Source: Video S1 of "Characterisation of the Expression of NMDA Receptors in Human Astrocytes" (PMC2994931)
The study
The authors use primary cultures of human astrocytes to ask whether these glial cells express NMDA receptors (glutamate-gated ion channels best known from neurons), and how the cells respond to NMDA receptor agonists, using PCR, immunostaining, calcium measurements and a cell death assay.

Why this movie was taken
It is the live calcium imaging part. Human foetal astrocytes, grown to confluence in a glass-bottom dish, were loaded with the calcium dye Fura-2 (excited at 340 and 380 nm, emission at 520 nm; the ratio indexes intracellular calcium) and bathed in HBSS with 50 mM glycine. trans-ACBD, a potent, selective NMDA receptor agonist (1 µM in the matching figure), was added by hand pipette during recording. Inverted microscope, 20× objective, single panel. Methods: an image every 15 s for 2 min before addition, then every 5 s for 2 min after. No clock is visible in the frames supplied; playback speed, moment of addition and colour scale are not stated. The printed scale bar appears to read 0.05 mm.

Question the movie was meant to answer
Does the calcium signal in the astrocytes change when the agonist is added, and if so, in which cells and when?

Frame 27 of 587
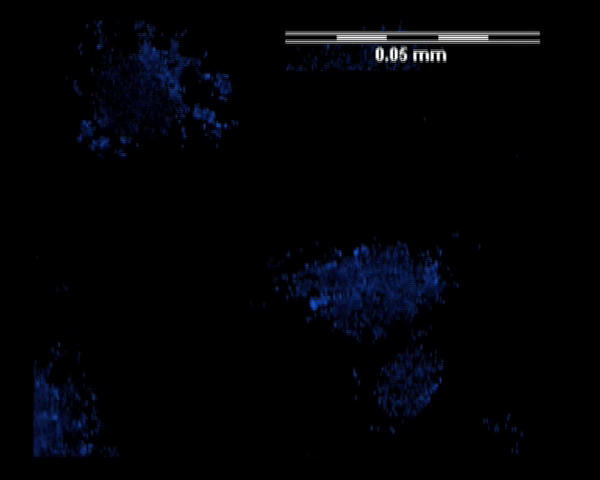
These are human foetal astrocytes, which signal mainly through cytosolic calcium rather than action potentials. Pumps in the plasma membrane and endoplasmic reticulum normally hold that calcium low, around 100 nM in most resting cells. It rises when membrane channels open or the ER releases its store, and gap junctions can pass the signal between neighbours. An NMDA receptor is one possible entry route: it needs an agonist at its glutamate site plus glycine as co-agonist, and then admits calcium and sodium. Glycine is already in the bath, so trans-ACBD will test whether these cells carry functional receptors.

The astrocytes are probably at rest now, before the agonist. A few cell bodies give a weak, fairly even Fura-2 signal: one broad cell about 30 µm across, a smaller rounded profile beside it, a patchier cell farther off, and others cut by the field edge. No cell stands out with a strong signal; the slightly stronger specks at some margins could be local calcium differences or ratio noise where cells are thin. The culture was confluent, so the dark areas between probably hold flat processes below the display threshold. Because the colour scale is not given, "low calcium" remains an inference until later frames provide a comparison.

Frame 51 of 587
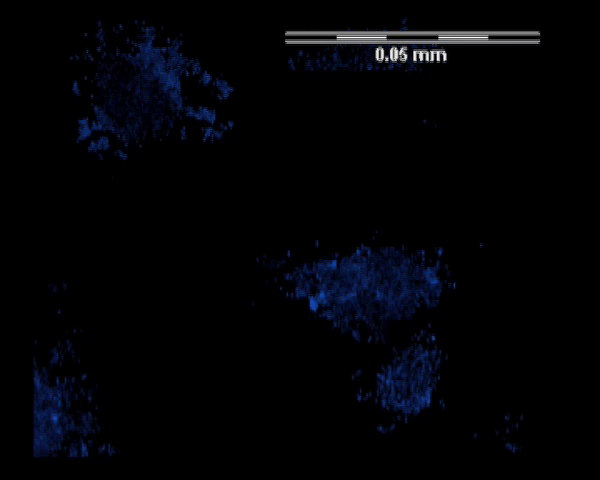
The small rounded astrocyte may already be raising its calcium while the others hold theirs steady. Its Fura-2 signal strengthens by about half over two new measurements, whereas the broad cell, the patchier cell and the one cut by the field edge stay within about 15% of where they began. The step is small and partly reflects more pixels clearing the display threshold, so it remains tentative. No calcium wave crosses any cell or passes between neighbours, and there is no shared response to agonist. The flat baseline elsewhere would fit calcium leaking in about as fast as the membrane and ER pumps remove it.

The strongest speck, at one margin of the broad cell, stays in place while the surrounding grain reshuffles. That makes random noise a less likely explanation for it than my first note allowed. It could be dye trapped in an organelle, a local calcium difference, or a consistent ratio error at a thin edge. A brief calcium puff is unlikely, because it would normally fade within seconds.

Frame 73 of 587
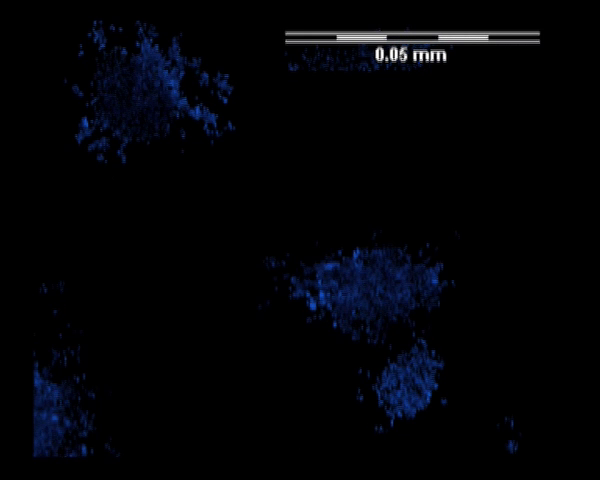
The small rounded astrocyte is letting its calcium drift upward while its neighbours stay at baseline. In the one new measurement of this interval its Fura-2 signal becomes stronger and more even across the whole profile, the third successive small rise, and now stands at about twice its first level. The broad cell beside it, the patchier cell and the edge cell keep nearly the same overall signal, so no rise has visibly spread between cells.

Cultured astrocytes often show spontaneous calcium fluctuations, commonly from ER release through IP3 receptors, and a little extra entry or slower pumping could do the same. An agonist in the bath should reach several cells, so a weak change in one is poor evidence for NMDA receptor activation. Each ratio image is held over about twelve movie frames, so every step is one new measurement and its true speed is unknown. The broad cell's marginal speck weakens slightly but persists, so it is still unlikely to be a brief puff.

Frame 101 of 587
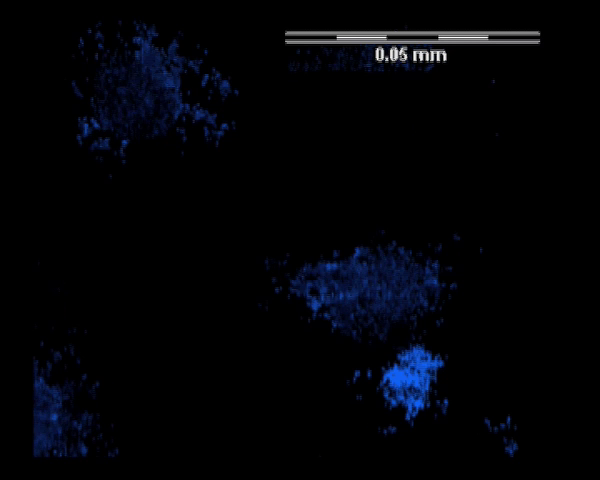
The small rounded astrocyte is now clearly raising its cytosolic calcium. Its Fura-2 signal climbs strongly through the first two of three new measurements, to about four times its first level, and its brightest parts strengthen again in the third. The broad cell beside it, the patchier cell and the edge cell stay near baseline. The rise is cell-wide, with no visible wavefront, and has not clearly spread to its neighbours.

A sustained climb means calcium is arriving faster than the pumps remove it. If no images were skipped, these three steps took about 15 s at the faster sampling rate or 45 s at the slower. Entry through NMDA receptors is possible if agonist has arrived and only this cell is sensitive, but spontaneous ER release would look the same.

In the last measurement the cell's signal also pulls into a smaller, ragged patch, with nearly a fifth of its area lost. The cell may be contracting, or its thinner parts may be losing usable ratio pixels, because high calcium dims Fura-2's 380 nm signal. With its rounded form, a stressed, leaky cell is another explanation.

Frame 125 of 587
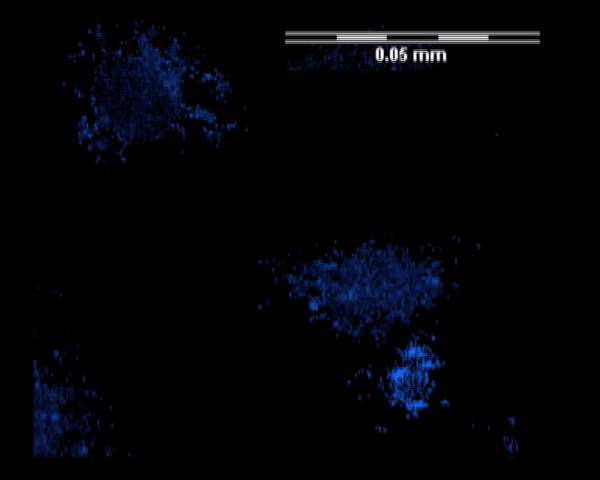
The small rounded astrocyte's calcium has become hard to read, while its neighbours show the first hint of a rise. In one new measurement the rounded cell's Fura-2 signal breaks into a patchy rim around a weaker centre. The lit parts are dimmer than before, which would fit partial recovery, as ER and plasma membrane pumps outpace a weakening source. However, more of the body is also blank, and high calcium can dim the 380 nm signal until ratio pixels fail, so a fall in calcium is not established. A real calcium difference between rim and centre is less likely, because diffusion would normally even it out within seconds. What remains is still stronger than at rest.

The broad cell's middle and the patchier cell's body strengthen by about a quarter over their early level, whereas the edge cell does not, so this is not a brighter field. A little calcium or IP3 passing through gap junctions, or a weak stimulus reaching all three cells, could do this.

If the movie gives each image equal screen time, this is probably just before trans-ACBD addition, but that timing is too loose to exclude the drug.

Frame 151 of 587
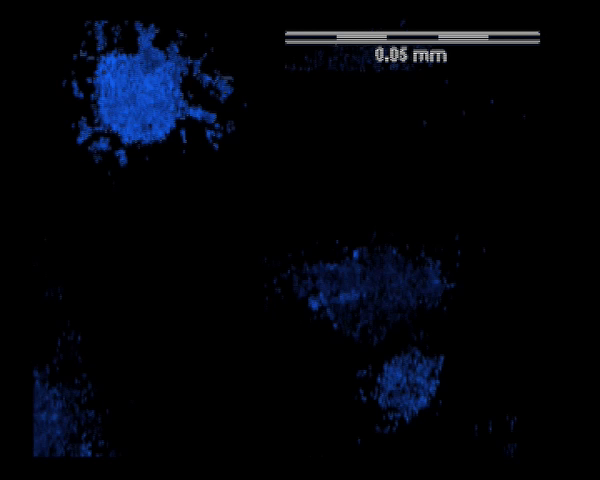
The astrocytes now show their first shared calcium response, after a short build-up. In the first new measurement the broad cell's middle strengthens further, to about half above its early level, and the patchier cell rises slightly. In the next, the patchier cell's Fura-2 signal jumps to the strongest yet, the broad cell's middle rises steeply while its margins rise less, and the rounded cell's patchy signal fills in. The edge cell dips in that same measurement, so the field is not simply brighter. By the third the broad cell is back near baseline, the rounded cell has weakened and the patchier cell has fallen only partly. Cells probably differ in receptor number, store content or pump rate.

With equal screen time per image, this falls close to the expected trans-ACBD addition. Entry through NMDA receptors, perhaps amplified by ER release, therefore fits. So does the push of pipetted fluid, since cultured astrocytes answer gentle shear with transient calcium rises (PMC11167526). The build-up argues against one sudden push as the whole cause, and leaves room for a signal spreading from the rounded cell through gap junctions or ATP.

The broad cell's strongest region is about 12 by 15 µm, probably the nucleus and surrounding cytoplasm.

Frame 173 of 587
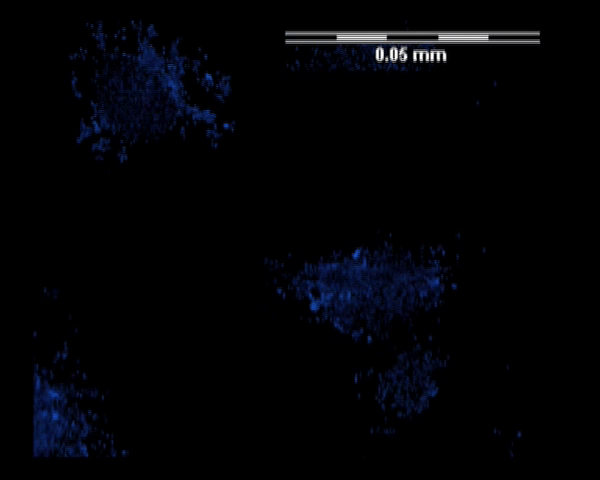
The astrocytes have ended their shared calcium transient. The patchier cell drops from a strong Fura-2 ratio to near baseline in one new measurement, and the small rounded cell falls with it to its weakest level since it began rising. The broad cell stays low, and the edge cell's slight strengthening is too small to call a response. Clearing this quickly, probably in 5 to 15 s, means the source shut off while ER and plasma membrane pumps, perhaps with sodium–calcium exchange, removed the load.

The small cell's recovery makes the leaky, damaged cell I suggested earlier unlikely.

If trans-ACBD is already in the dish, it should remain there, and NMDA receptors often desensitise only partly, so sustained entry is not evident. A brief ER release or a pipetting push fits well, and so would a local agonist pulse that then diluted. The timing is also loose enough that this transient could have preceded the drug.

The patchier cell's middle is now weaker than its outer strands, much as at baseline, so this is probably its resting pattern returning.

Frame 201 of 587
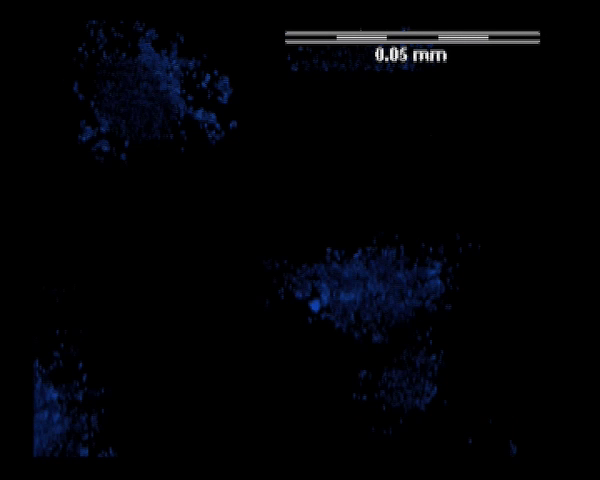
The astrocytes have settled back to a quiet state, with no second shared transient and no sustained rise. Over about three new measurements the patchier cell keeps its resting pattern of a weak middle and stronger outer strands, and the broad and edge cells hold near baseline. The small rounded cell ends with its weakest Fura-2 ratio since its rise began, so its pumps have probably finished clearing the load, which further weakens the damaged-cell idea. The broad cell's marginal speck is stronger again, but it has persisted through rest and response alike and does not spread, so it is unlikely to be where calcium enters.

If trans-ACBD is present, these cells show no obvious continuing NMDA receptor current; desensitisation or efficient calcium removal could hide a small one. The images refresh faster than the stated schedule, spread evenly over the movie, would predict, so timing stays uncertain. Counted at 15 s per image from the first, however, the 2 min baseline would end just before the shared transient. Since then the cells have also slipped together by about 0.3–0.4 µm, after holding still, a hint that the dish was disturbed, as hand pipetting might do.

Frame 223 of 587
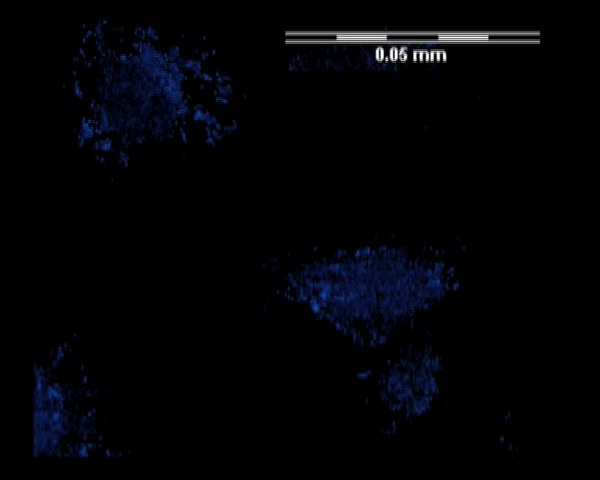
The astrocytes remain near resting calcium, apart from a small upturn in the rounded cell. In the one new measurement of this interval, its Fura-2 ratio rises modestly across the whole profile from the low it had just reached, while the broad and edge cells hold steady. The patchier cell's middle fills in slightly, but its outer strands do not strengthen, so this is no clear response.

The rounded cell has already risen alone once, so it may be starting another spontaneous fluctuation, with its ER store probably refilled enough to release again. A single reading this weak could also be ratio noise, and a second rise in the following images would be needed to decide. Calcium entry through NMDA receptors is not excluded, but if trans-ACBD is present, it is still driving no shared or sustained rise.

The broad cell's marginal speck weakens again without any matching change in the cell around it, which fits a local ratio error or trapped dye better than a calcium source.

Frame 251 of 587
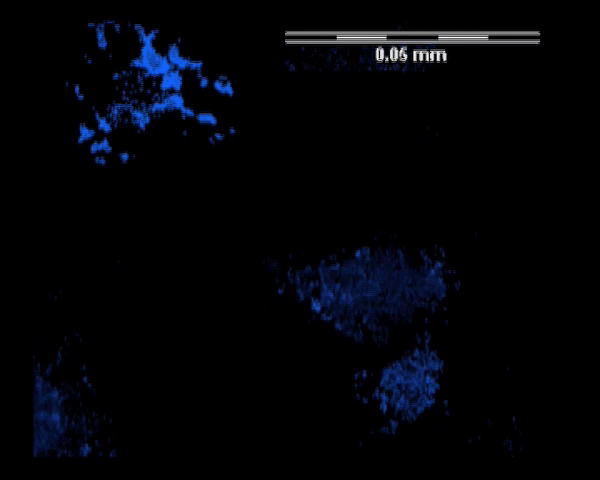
The rounded and patchier astrocytes are launching a second calcium rise, with the rounded cell leading. The rounded cell's Fura-2 signal more than doubles over two measurements, then holds. The patchier cell stirs only slightly in the first, then about triples across the whole body in the second, with the centre and outer strands rising in the same image. In the third, the strands climb further while the middle goes almost blank, below even its resting signal. Calcium is unlikely to fall that far while rising alongside, so those pixels have probably failed. High calcium may dim the 380 nm signal below threshold, though a thick centre should keep more light than thin strands, so calcium would have to be highest there or the ratio off scale. The same failure could explain the rounded cell's patchy signal at frame 125.

The broad cell lies between these two yet stays near baseline, which argues against a wave passing through it.

Trans-ACBD could open NMDA receptors in only some cells, with ER release probably amplifying the entry. Spontaneous ER release still fits, because both cells have risen before and the addition time is unknown.

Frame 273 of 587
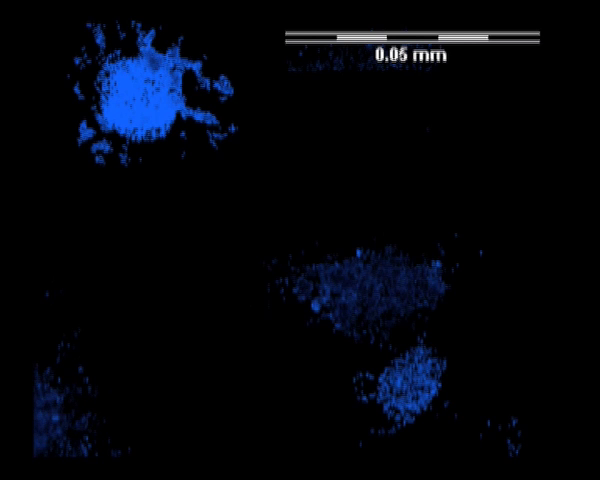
The patchier astrocyte's large calcium rise is now readable through the cell centre. In one new measurement the almost blank middle, about 15 µm across and probably the nucleus with its surrounding cytoplasm, fills with a near-maximal Fura-2 ratio, while the outer strands stay high. In other cells calcium can reach the nucleus late, because it enters through nuclear pores. A late arrival does not fit here: the centre had already risen together with the strands before it went blank. Failed ratio pixels returning to range are more likely. Calcium may therefore have peaked in the blank image and already be easing, or simply have become measurable again.

The rounded cell strengthens again, whereas the broad and edge cells stay low. Uneven NMDA receptor expression could explain this selective response, with ER release probably boosting it. Independent spontaneous release remains possible, but two cells elevated for several measurements make an agonist response more plausible than before.

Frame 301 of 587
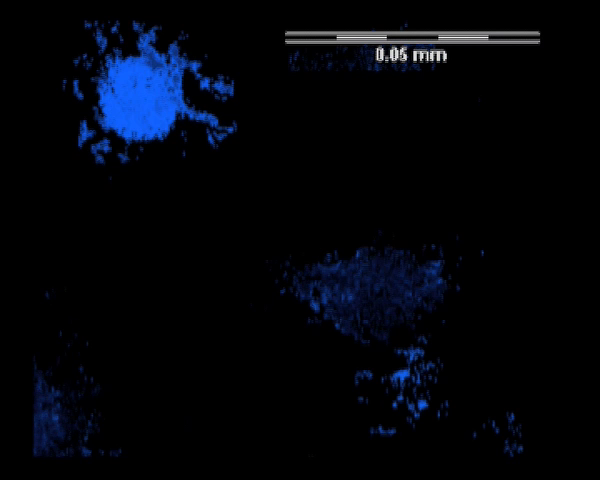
The patchier astrocyte is now holding its calcium high instead of clearing it, unlike the brief shared transient. Its centre keeps a near-maximal Fura-2 ratio through about three new measurements, so calcium supply is roughly matching removal, although a saturated display could hide changes. An ER store releasing alone would tend to run down, so the plateau suggests entry from outside, through NMDA receptors if trans-ACBD is present or through store-operated channels.

The rounded cell breaks up in one measurement into scattered strong specks and stays that way. Recovery should restore its weak, even resting signal, so the blank areas more likely mark failed ratio pixels. Calcium may have risen far enough to dim the 380 nm signal; dye loss or a change in cell shape could look similar. Faint specks just outside the body, possibly thin parts of the same flat cell, stay stronger than at rest while the body is blank, which fits high calcium. The patchy signal at frame 125 could have been a milder version of the same thing.

The broad and edge cells stay near baseline, so the response remains selective.

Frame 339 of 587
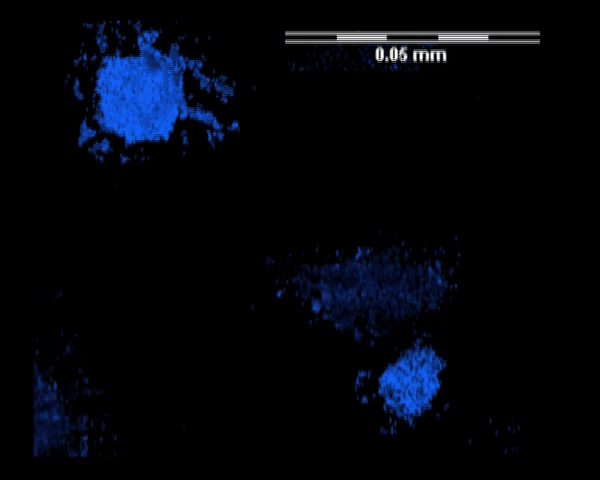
The rounded astrocyte now holds high calcium across its whole body, joining the patchier cell in a sustained response. Its scattered specks are replaced within one new measurement by a strong Fura-2 ratio that fills in further over the next two. The patchier cell went through the same sequence earlier, from blank centre to strong, even signal. This supports failed ratio pixels in both cells, so the filling-in could mark calcium easing from an unreadable peak rather than a fresh rise.

The patchier cell's centre has just become grainier and slightly weaker, the first hint that removal is overtaking supply. Such a slow decline differs from the abrupt end of the shared transient, and would fit continuing entry through partly desensitised NMDA receptors, if trans-ACBD is present, or through store-operated channels.

The broad and edge cells remain near baseline. With the broad cell beside the rounded responder, sensitivity probably differs between cells, and any gap-junction coupling is too weak to raise its calcium visibly.

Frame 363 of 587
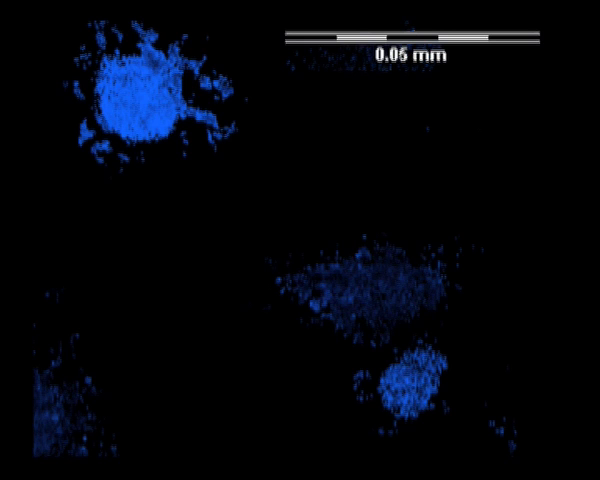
The two responding astrocytes are parting ways: the rounded cell is starting to clear its calcium while the patchier cell keeps its level high. In the one new measurement of this interval, the rounded cell's Fura-2 ratio falls moderately across its whole body, yet stays well above the broad cell beside it. Its pixels remain filled in, so this looks like real recovery rather than another dropout. It also suits the idea that the earlier filling-in marked calcium easing from an unreadable peak, though one reading cannot settle that.

The patchier cell's centre becomes smooth and near-maximal again, so the slight weakening I read as the start of removal was probably noise or a brief fluctuation.

If trans-ACBD is present, both cells should sense a similar dose, so their different timing probably reflects receptor number or desensitisation, store content, or pump capacity. Independent spontaneous release would also be unsynchronised. The broad and edge cells remain near baseline.

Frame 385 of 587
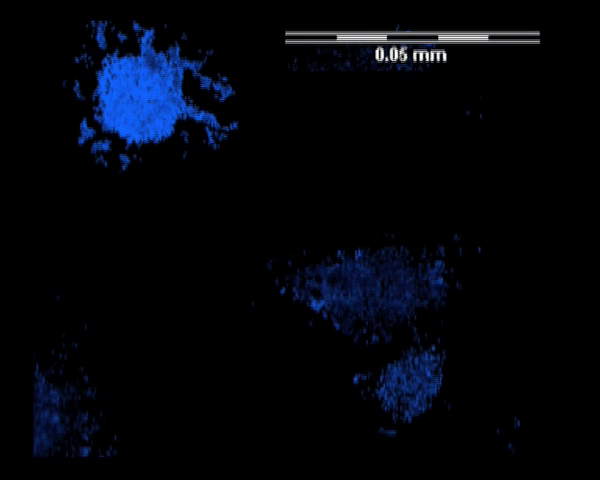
The rounded astrocyte keeps clearing its calcium, so removal now steadily outpaces supply. Its Fura-2 ratio falls in two further measurements, making three successive drops across the whole cell, and its pixels stay filled in. This confirms the recovery I called tentative, and the cell now sits only moderately above the broad cell beside it.

This cell returned to rest within two measurements after the shared transient, whereas three have now passed without doing so. The slower decline probably reflects a dwindling supply as well as a larger load, rather than weak pumps. If trans-ACBD is present and was not washed out, its NMDA receptors could be desensitising. An ER store running down, with store-operated entry fading as it refills, would look the same.

The patchier cell's centre stays near-maximal, so its supply still roughly matches removal, although display saturation could hide a slow fall. One cell recovering while the other holds points to control within each cell rather than a shared change in the bath. The broad and edge cells remain near baseline.

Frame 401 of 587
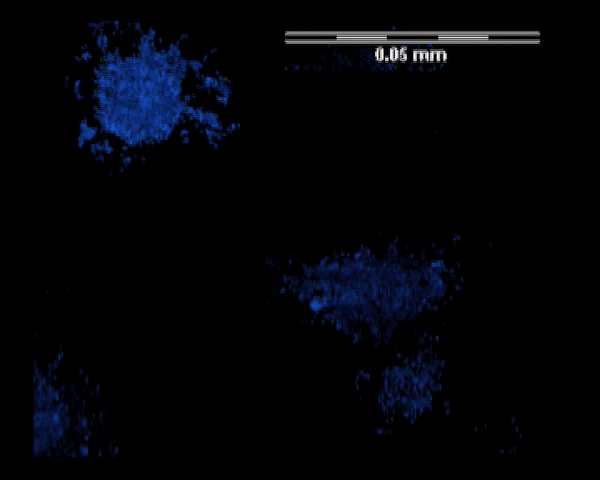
The patchier astrocyte has left its plateau and is now clearing calcium, so both responding cells are recovering together. Its Fura-2 ratio drops sharply in one new measurement and again in the next, leaving it well above the broad cell. Its pixels stay filled in, which argues for falling calcium rather than another dropout. The centre falls more than the outer strands, and the resting pattern of a weaker middle begins to return. The rounded cell weakens further, almost to the broad cell's level.

Pumps that could not outpace supply before now do, so the source has probably weakened. If trans-ACBD is present, NMDA receptor desensitisation or dilution of a local dose would fit, as would fading store-operated entry. I leaned too firmly on control within each cell last time: display saturation could have hidden an earlier fall here, so a shared decline in stimulus is possible again. The broad and edge cells stay near baseline.

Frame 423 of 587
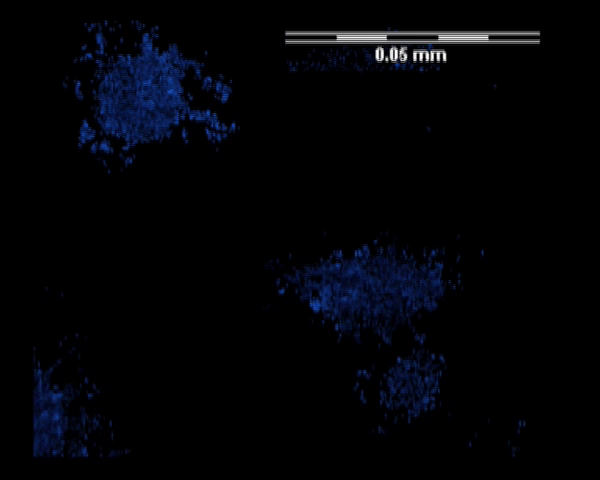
The patchier astrocyte is still clearing its calcium, with about a quarter of its rise left. In the one new measurement of this interval its Fura-2 ratio drops again, making three successive falls since its plateau, and the middle is now close to the strength of the outer strands. The strands are falling alongside the body and have lost more than half of their own rise. Body and processes are therefore recovering on much the same course, as expected when calcium supply fades across the whole cell and pumps act throughout it.

The rounded cell now reads slightly below the broad cell beside it, yet still a little above its own earlier resting level, so its recovery is nearly complete. No new rise appears in any cell, and the broad and edge cells hold near baseline. If trans-ACBD remains in the dish, the responses are ending despite it, which would fit NMDA receptor desensitisation or a source that depended on ER stores. A spontaneous event running its course would look the same.

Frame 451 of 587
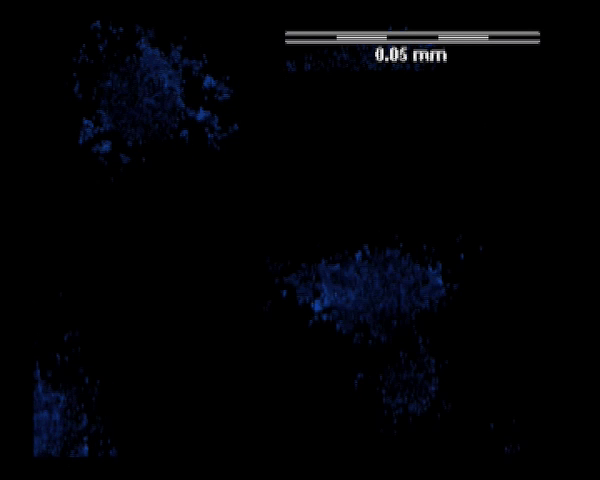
The patchier astrocyte has nearly finished clearing its calcium and is returning to its resting pattern. Its Fura-2 ratio keeps falling over three new measurements, with body and outer strands declining together, until the middle is again weaker than the strands. These falls are smaller than the first drop from the plateau, as expected when pumps slow as calcium nears rest. The strands are back at about their level before the rise, so their remaining excess over the middle is probably a thin-edge offset present at rest, not lingering entry.

The rounded cell weakens further, to below the broad cell and below its own earlier resting level. In other cells, calmodulin can keep the plasma membrane pump active after a load and briefly push calcium low; here the cell may instead be losing dim pixels at the display threshold as dye leaks or bleaches.

The broad cell weakens slightly and the edge cell holds, so the low level is not a field-wide dimming. If trans-ACBD is still present, any remaining NMDA receptor entry is too small to see.

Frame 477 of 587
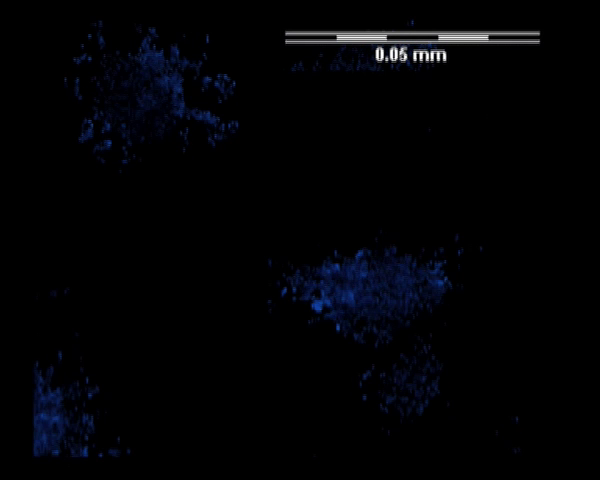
The astrocytes are now essentially at rest, with only a last small fading in the patchier cell. Its outer strands and middle weaken together over two new measurements, to a little below where they stood before any response. The strands had already regained that level, so this is unlikely to be calcium lingering in the processes. The broad and rounded cells also read lower than they did early in the recording, which points to gradual dye leakage or bleaching pushing dim pixels below the display threshold. A slightly lower resting calcium in these cells cannot be excluded.

The rounded cell stays weaker than the broad cell in both measurements, without recovering. A level that persists fits its own baseline or lost pixels better than a brief pump-driven undershoot. The edge cell holds steady.

No cell starts a new rise. If trans-ACBD is still present, it is not driving repeated oscillations, which fits desensitised NMDA receptors, but an ended spontaneous event would look the same.

